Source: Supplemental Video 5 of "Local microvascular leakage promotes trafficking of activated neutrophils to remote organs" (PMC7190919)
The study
The authors use confocal intravital microscopy of the cremaster muscle in living, anaesthetised mice to examine how microvascular permeability and neutrophil migration across venule walls relate to each other.

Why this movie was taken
It follows two fluorescent tracers of different size, given on opposite sides of the vessel wall. It shows a post-capillary venule in a wild-type mouse whose cremaster muscle was stimulated locally with IL-1β for 2 hours. Endothelial cell (EC) junctions are labelled with an anti-CD31 antibody (blue, both panels). Left panel: 75 kDa TRITC-dextran (red), injected into the blood as a plasma protein tracer. Right panel: 10 kDa AF488-dextran (green), superfused over the exposed tissue as a stand-in for a small protein about the size of a chemokine. The red tracer is injected at about 2 min and the green one superfused from about 7 min; at 17 min the green tracer is removed from the superfusate and replaced by solution containing 30 µM histamine. The printed clock runs from 0:00:00 to 0:47:00 (h:min:s). A scale bar is at lower left; stills in the related figure use 20 µm.

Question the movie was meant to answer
How is each tracer distributed inside and outside the venule over time, and does either distribution change with histamine?

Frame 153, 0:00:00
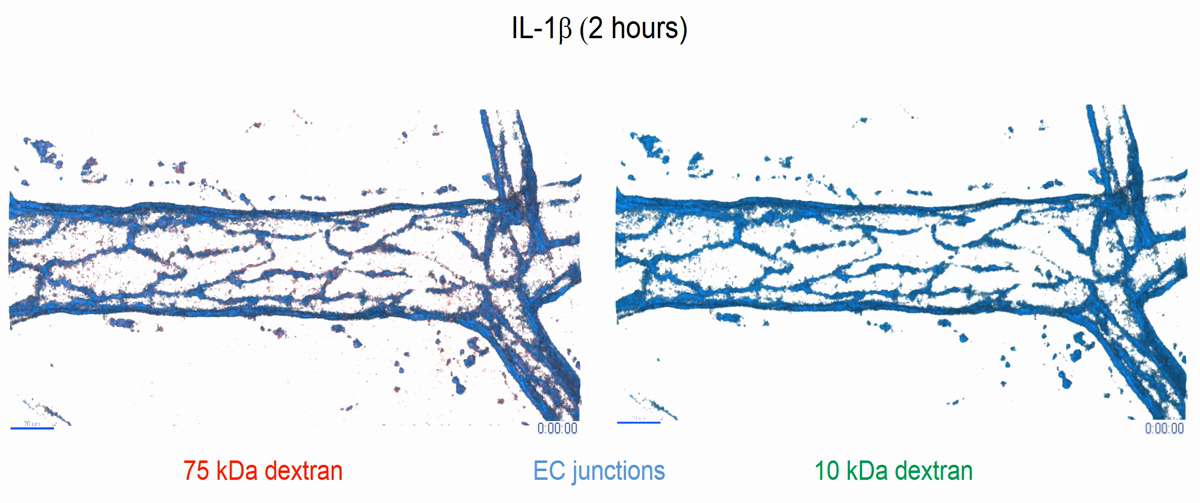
The venule wall here is a single layer of endothelial cells, normally backed by pericytes and basement membrane, which are unlabelled. CD31 at the cell contacts outlines elongated endothelial cells lying along the vessel axis, and the dense bands at both edges are the side walls seen in profile. Smaller vessels join at one end. If the bar is 20 µm, the venule is about 50 µm wide, at the large end for a post-capillary venule.

These venules are where inflamed tissue leaks plasma protein and admits neutrophils, both largely through endothelial junctions. VE-cadherin, also unlabelled, is central to holding them shut. IL-1β is known to make endothelium display adhesion molecules and chemokines, so this wall is probably already primed for neutrophil traffic, although no neutrophils are labelled here. Histamine acts within minutes, through endothelial H1 receptors, to loosen junctions. The two dextrans will test whether opened junctions let plasma macromolecules out and also let small, chemokine-sized molecules in from the tissue.

Neither tracer has been given, so lumen and interstitium are essentially empty in both panels: this is the baseline. The junctional network looks largely continuous. Its few breaks may reflect weak labelling and do not establish open pores. CD31-positive fragments outside the wall are perhaps bits of capillary or labelled leukocytes.

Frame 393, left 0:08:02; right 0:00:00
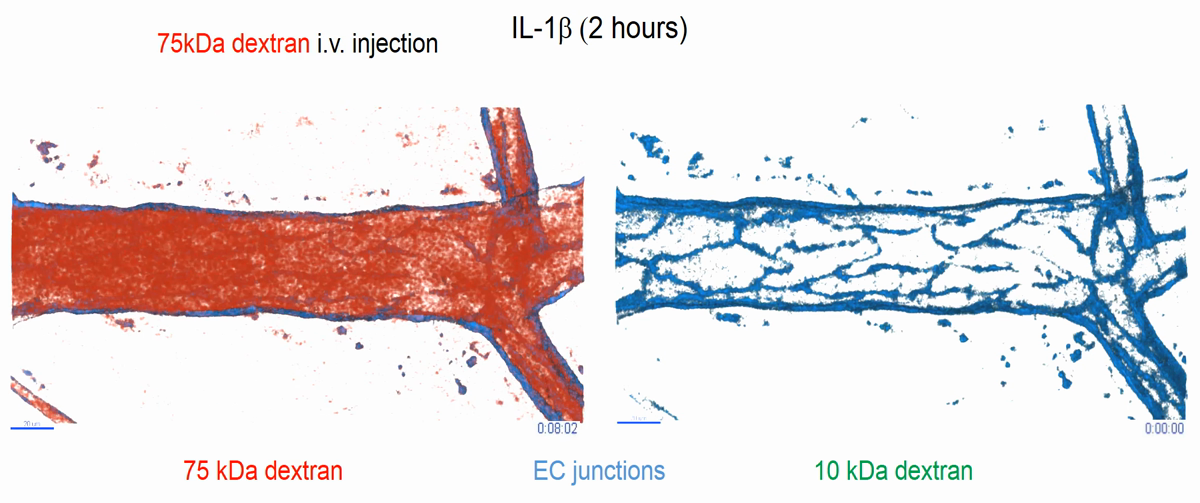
The IL-1β-stimulated wall is holding most of the plasma tracer in. Blood flow carries the 75 kDa dextran through the venule and its joining vessels between 1:44 and 2:24 on the left clock, and over the next five and a half minutes the signal still stops sharply at the CD31-lined edges. A strip at the tissue margin fills at the same time, so that CD31-positive fragment is a perfused capillary.

A little tracer does appear outside: sparse patches become clearer by 6:32 and 8:02, some close to the wall. This probably reflects slow leak through primed junctions or by transcytosis. The patchiness could mean uptake by perivascular macrophages, or a faint haze only partly passing the display threshold.

Junctions across the venule's face are masked by bright plasma, not lost. Paler areas in the lumen may be where blood cells exclude dextran. The right panel is still held at 0:00:00, so it says nothing yet about inward passage of the 10 kDa tracer.

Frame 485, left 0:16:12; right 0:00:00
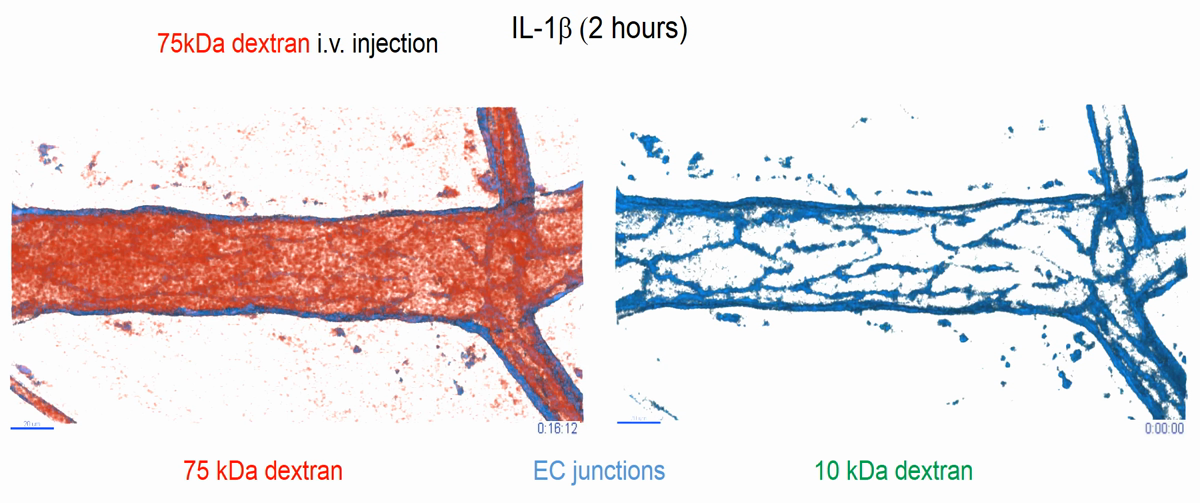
The IL-1β-stimulated wall holds its plasma tracer through this interval. Until the last minute, to 15:06, the 75 kDa dextran stops at the CD31-lined walls, and the few extravascular patches stay in place and hardly grow. That weakens the idea of a steadily growing leak and fits local cell uptake better.

At 16:12, fine speckles of dextran appear through the interstitium on both sides, and in the same image the lumen turns paler and more granular. A real leak should build up from the wall, but most of the speckles lie scattered across both flanks at once. A change in signal level or focal depth is therefore the likelier cause, although a slow leak through primed junctions or from neighbouring vessels remains possible. Histamine is not due until about 17 min, so this should not be read as its effect.

No gap is resolved in the CD31 outline. The right panel is still at 0:00:00, leaving inward passage untested.

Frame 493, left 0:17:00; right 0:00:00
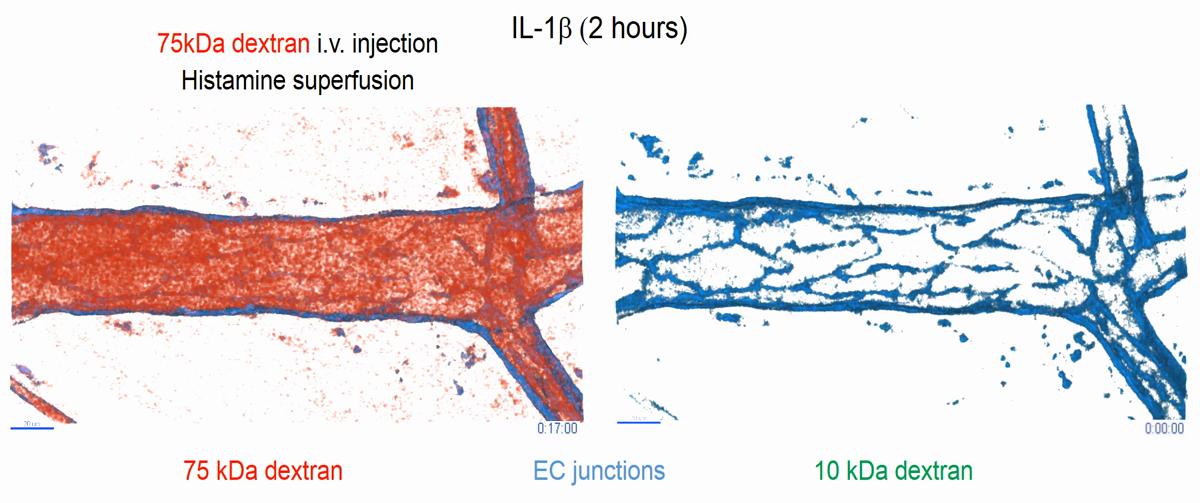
The venule shows no response yet as histamine superfusion is announced at 0:17:00. The 75 kDa dextran still fills the lumen up to the CD31-lined walls, and the interstitial speckles neither spread nor brighten. Even the grain within flowing blood is unchanged, so this is probably the 16:12 image held over. It therefore serves as the pre-histamine reference, not as evidence that the wall resists the mediator.

The speckles were present before histamine, so it is not their likely cause. A change in signal level, or slow leak through the IL-1β-primed wall, fits better.

From here, histamine must diffuse through the tissue to endothelial H1 receptors. In other endothelium, the receptors' calcium and RhoA signalling raises actomyosin tension and loosens VE-cadherin contacts within minutes. New dextran building up beside the wall would support that here. The right panel, still at 0:00:00, leaves 10 kDa entry untested.

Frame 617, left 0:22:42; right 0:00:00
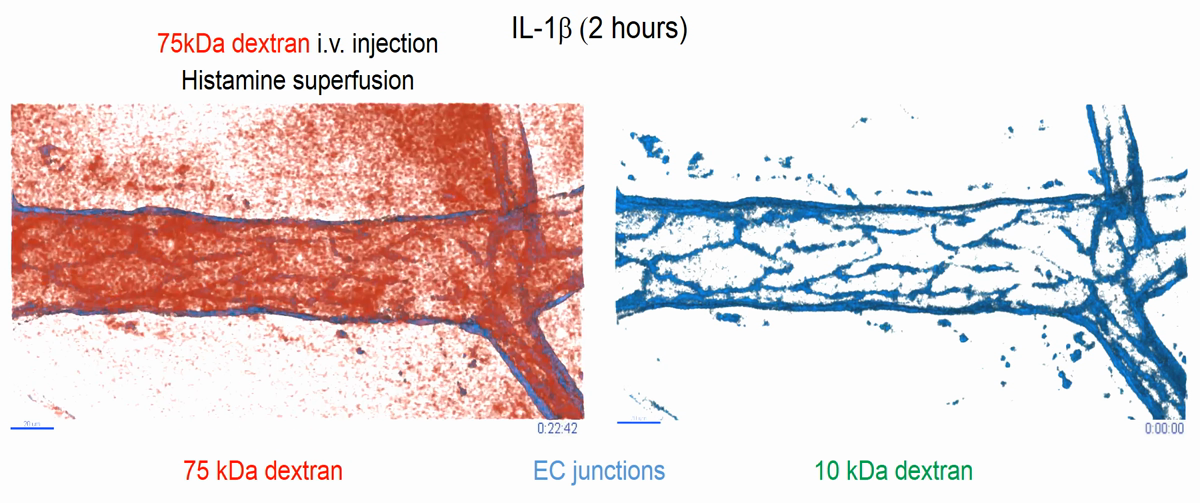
Histamine is now followed by a clear failure of the wall's plasma barrier. At 18:11 the 75 kDa dextran is still confined to the lumen. By 19:41 it begins to collect in the tissue beside the joining vessel, and by 22:02 it floods that flank; the picture is then held unchanged to 22:42. Tracer is densest against this vessel, thins along the flank and rises again at its far end, which suggests more than one source. The opposite flank gains much less, mostly near the vessel junction.

A lag of less than three minutes fits H1-driven junctional opening at a few favoured sites, although some tracer may come from vessels out of view. In mouse ear, histamine makes dye leak mainly around venules within five minutes, through H1 receptors (PMC4497677).

The CD31 outline stays continuous: the gaps are probably too small or brief to resolve, and CD31 can persist where VE-cadherin contacts part. The lumen pales at 19:41 but has partly recovered by 22:02, so plasma tracer is not being exhausted.

The 16:12 speckles had largely cleared by 18:11, so they were probably signal fluctuation rather than slow leak. Inward 10 kDa passage remains untested.

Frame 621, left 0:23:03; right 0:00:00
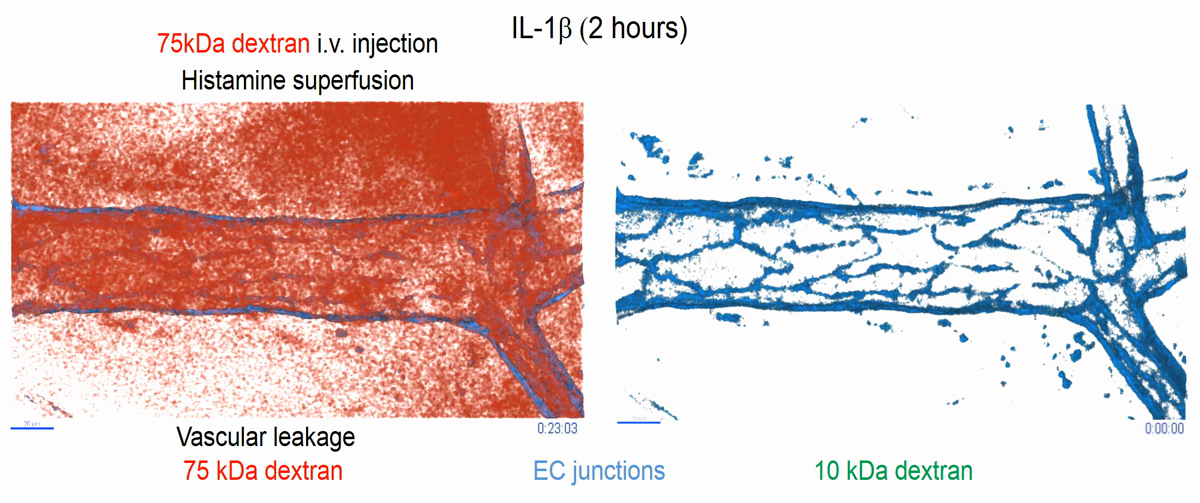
The leak is now involving both sides of the venule. The image at 22:42 had been held since 22:02, so the change by 23:03 took about a minute. In that time 75 kDa dextran fills the paler middle of the already flooded flank and speckles the opposite flank, which had lagged. On the opposite flank it is densest toward the vessel junction and thins steadily away from it.

The main venule is probably not the only source, or even the strongest, because tissue against the mid-length of its wall on the lagging side stays paler than tissue near the junction. Favoured leak sites around the converging branches, or vessels out of view, fit this better than uniform opening of the wall. Diffusion could carry a dextran this size tens of micrometres in a minute, helped by plasma fluid filtering outward, but some of the jump may be faint tracer crossing the display threshold.

The lumen remains well filled, so blood flow is resupplying tracer. CD31 still shows no resolved gap, and the unstarted right panel leaves 10 kDa entry untested.

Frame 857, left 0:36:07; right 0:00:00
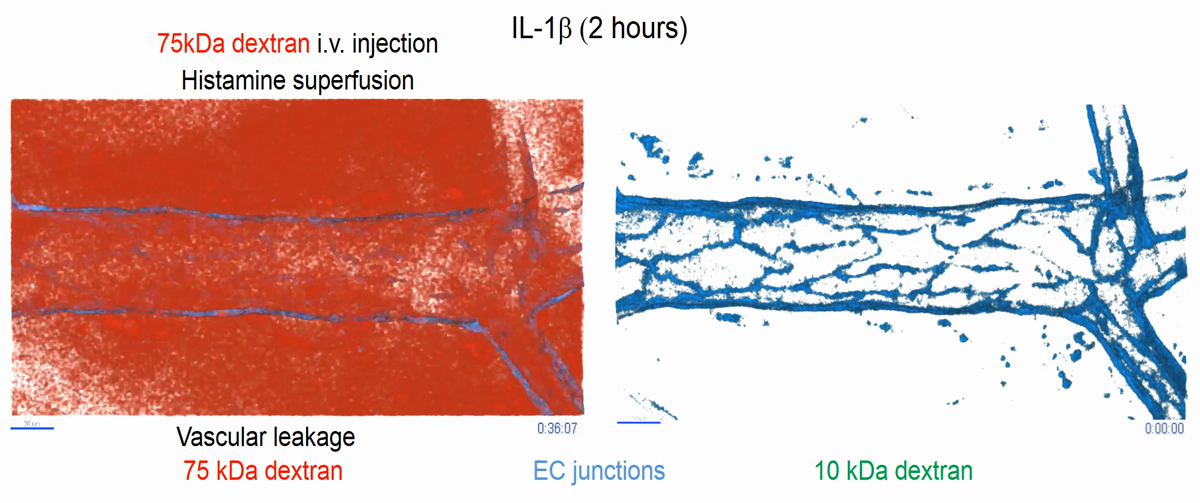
The tissue around the venule goes from patchy leak to being nearly filled with plasma tracer, then approaches a plateau. The 75 kDa dextran spreads fastest up to about 27:24, as the lagging flank fills from the junction end outward, and changes little after about 31:45. The far corner of that flank and the pocket beyond the joining vessel fill least, again pointing to uneven leak or spread.

The plateau need not mean that junctions have resealed. Histamine-induced gaps are often transient elsewhere, but a shrinking plasma-to-tissue gradient or a saturated display would look the same.

Brighter spots build up just outside the wall from 27:24, some near the early perivascular patches. Perivascular macrophages probably concentrate leaked dextran there, though local pooling is possible. The lumen stays perfused; its persistent pale zone near the junction may be dextran-excluding blood cells. CD31 still outlines the side walls, without resolved gaps. Inward 10 kDa entry remains untested.

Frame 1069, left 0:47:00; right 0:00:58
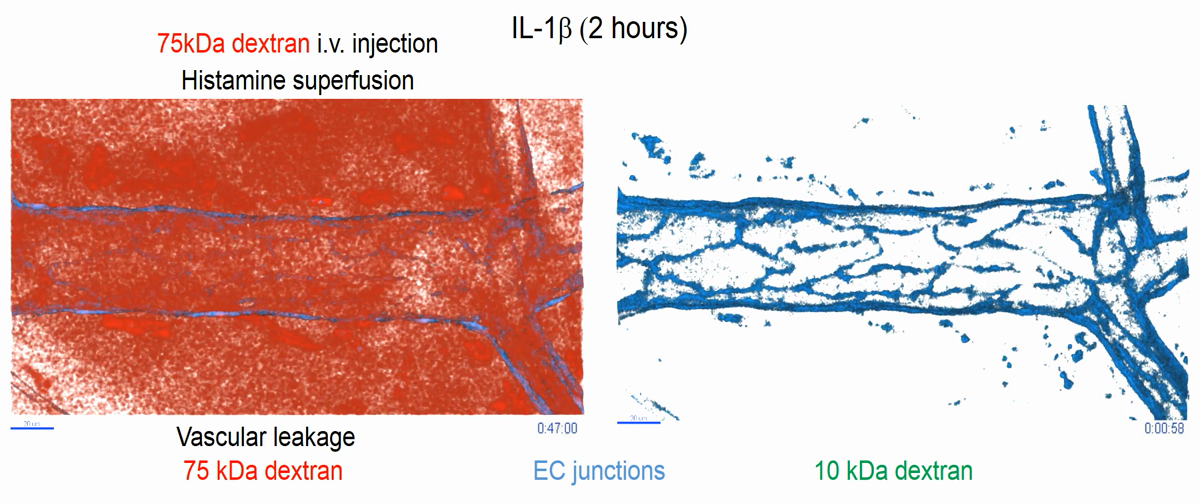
Plasma tracer is now declining in the tissue and, less evenly, in the lumen. The 75 kDa dextran creeps a little further into the slow-filling margins until about 40:18, then the interstitial haze thins by just under a tenth on both flanks to 47:00. Luminal signal fades by a similar fraction and grows grainier. Because the two fall almost together, a falling plasma level or bleaching would explain much of it. Histamine-opened junctions may also have begun to reseal while superfusate and lymph carry dextran away, but this decline does not show it.

The study's other venule treated with IL-1β and histamine makes resealing plausible: its tissue tracer cleared almost completely within about 40 minutes of histamine while its lumen stayed nearly as bright.

Discrete patches stay bright as the haze recedes, beside the wall and increasingly across the flank that flooded first. Their retention supports uptake by perivascular macrophages, though some may simply be unmasked, and trapped pools remain possible.

The right panel has started, but its 0:00:58 is early in its own timeline, before the 10 kDa dextran is due at about 7 min. Its empty lumen and tissue are therefore only a baseline.

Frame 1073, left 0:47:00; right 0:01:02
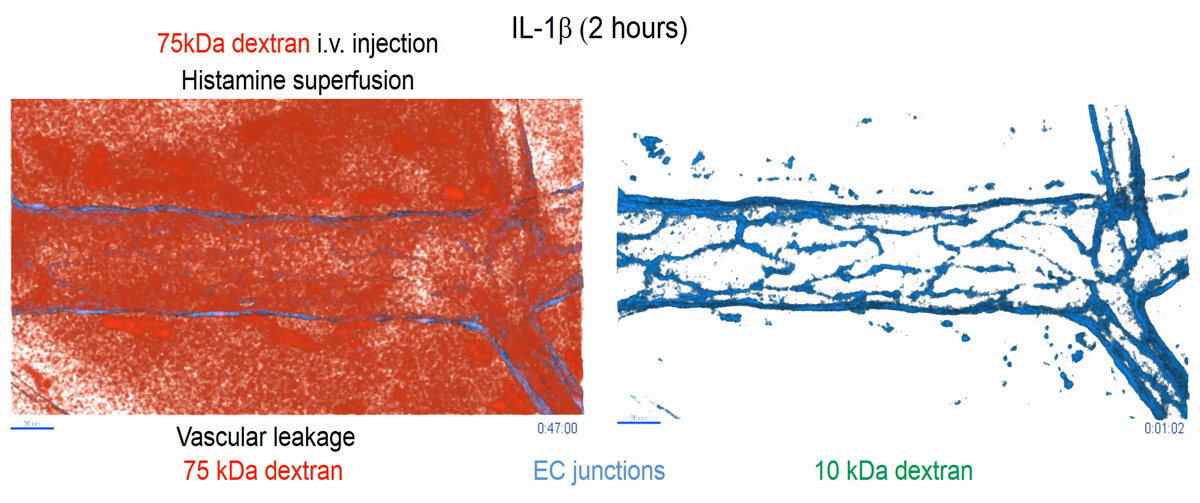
The venule does not visibly change, and it is still at baseline, about six minutes before the 10 kDa dextran is due. The image at 0:00:58 had been held from time zero, so this fresh one is about a minute later, not four seconds. Its CD31 pattern matches the other panel's image from the same clock time in fine detail, so the two panels show one recording. Without plasma dextran masking them, the CD31-lined contacts show clearly across the vessel face, outlining the same elongated endothelial cells in the same arrangement.

A few contacts thin, break or thicken, including one short link near mid-wall that drops out. Even over a minute, such small scattered changes fit weak labelling or a slight focal shift better than junction remodelling. This supports the earlier caution that a break in CD31 is not evidence of an open pore; tracer passage has to be the test. The left panel stays held at 0:47:00, so it adds nothing about recovery.

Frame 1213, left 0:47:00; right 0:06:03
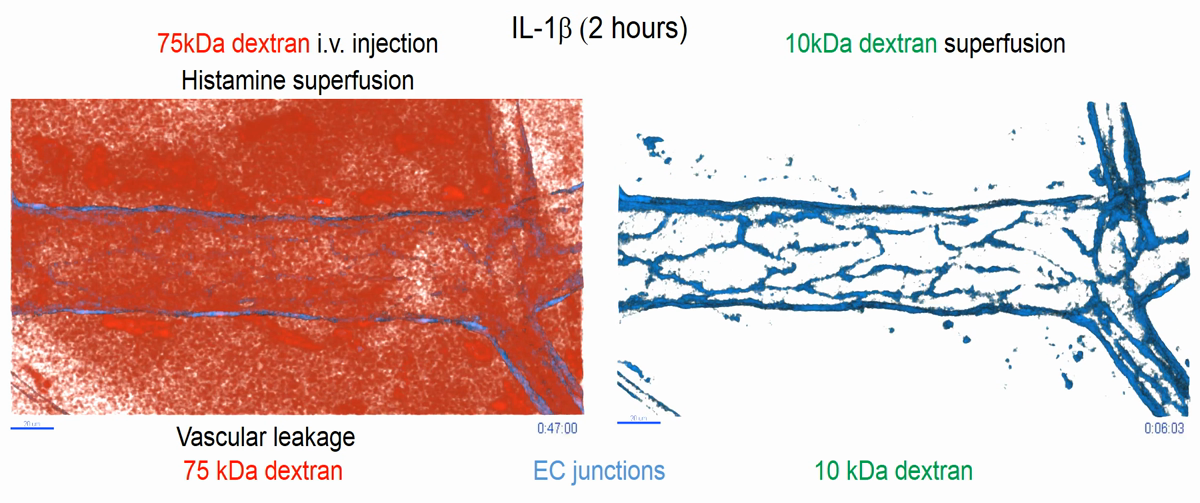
The IL-1β-stimulated venule still shows no 10 kDa dextran in its lumen or surrounding tissue at 6:03, although the superfusion caption is already up by 4:47. The stated start is about 7 min, so this absence cannot be read as exclusion by the wall: the tracer may not have been added yet, may still be diffusing in, or may be below display threshold.

Because both panels show the same recording, plasma already carries the 75 kDa tracer by now. The empty lumen here therefore means that tracer does not bleed visibly into the 10 kDa channel, which makes any later signal easier to trust.

The endothelial cells keep the same CD31-lined arrangement for five minutes. Contacts that look more broken at 4:47 are restored by 6:03, and the marginal capillary's walls become clearer from 2:24, probably through focus or signal shifts. Most CD31-positive fragments outside the wall stay put, which argues against crawling leukocytes.

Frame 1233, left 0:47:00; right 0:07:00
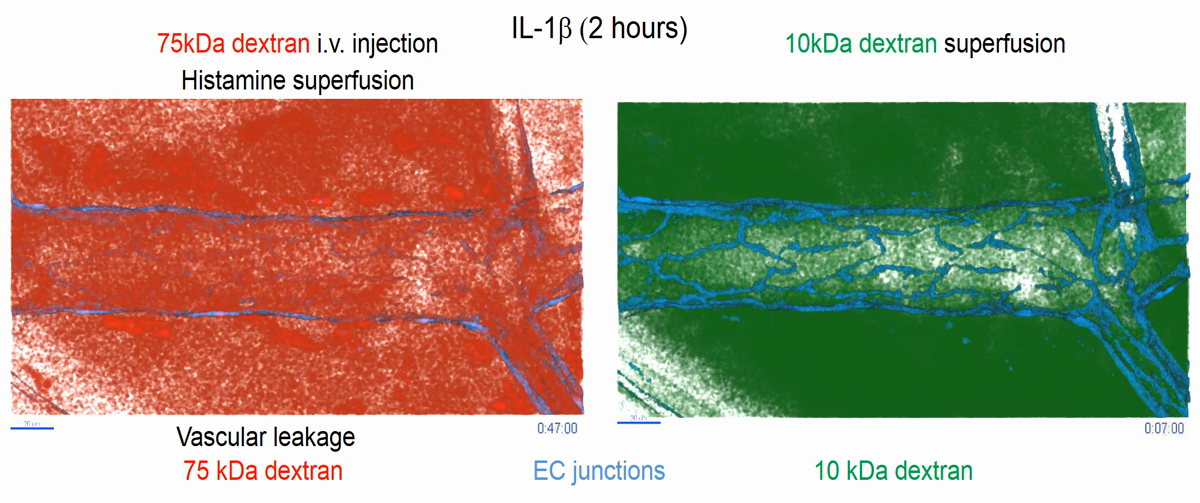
The 10 kDa dextran now floods the interstitium before histamine, and the venule lumen stays clearly less filled. Between 6:03 and 7:00 the tissue on both flanks becomes densely filled, as expected for a small tracer diffusing from superfusate through loose matrix. Signal steps down at the CD31-lined walls, and the joining vessel's lumen is nearly empty, so endothelium is holding back even this chemokine-sized tracer.

The venule is not blank. Its haze is thickest beside the side walls and thinnest mid-lumen, which suits tracer in tissue above and below a rounded vessel. Some could have crossed junctions, but flowing blood should carry it off quickly. CD31 contacts keep their arrangement.

The far corner and the pocket beyond the joining vessel fill poorly here too, from the opposite side. This weakens my attribution of their slow 75 kDa filling to uneven leak: muscle fibres limiting accessible space, or poorer imaging, may explain both.

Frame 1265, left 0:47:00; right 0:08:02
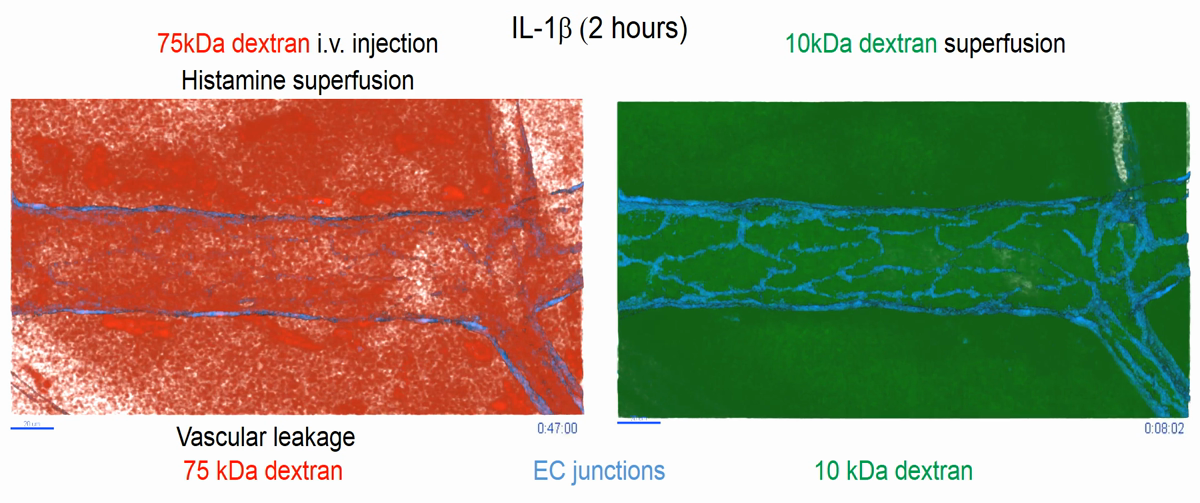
The 10 kDa dextran keeps loading the tissue, and by 8:02 it covers the venule as densely as the interstitium. The far corner and the pocket beyond the joining vessel, which lagged at 7:00, are now full too. About a minute is enough for a molecule this small to diffuse tens of micrometres through loose matrix. This corrects my last note: fibres do not keep tracer out of those regions, although they may slow its arrival.

The signal step at the venule's CD31-lined walls has gone, before any histamine. Some tracer may be crossing the IL-1β-primed endothelium, but flowing blood should keep diluting it. Tracer in tissue above and below the vessel, added together in a nearly saturated display, is probably the main cause. The joining vessel's lumen remains partly pale and a faint pale patch persists near the junction, so some exclusion survives.

The endothelial contacts keep their arrangement, so nothing visible suggests the junctions have suddenly opened.

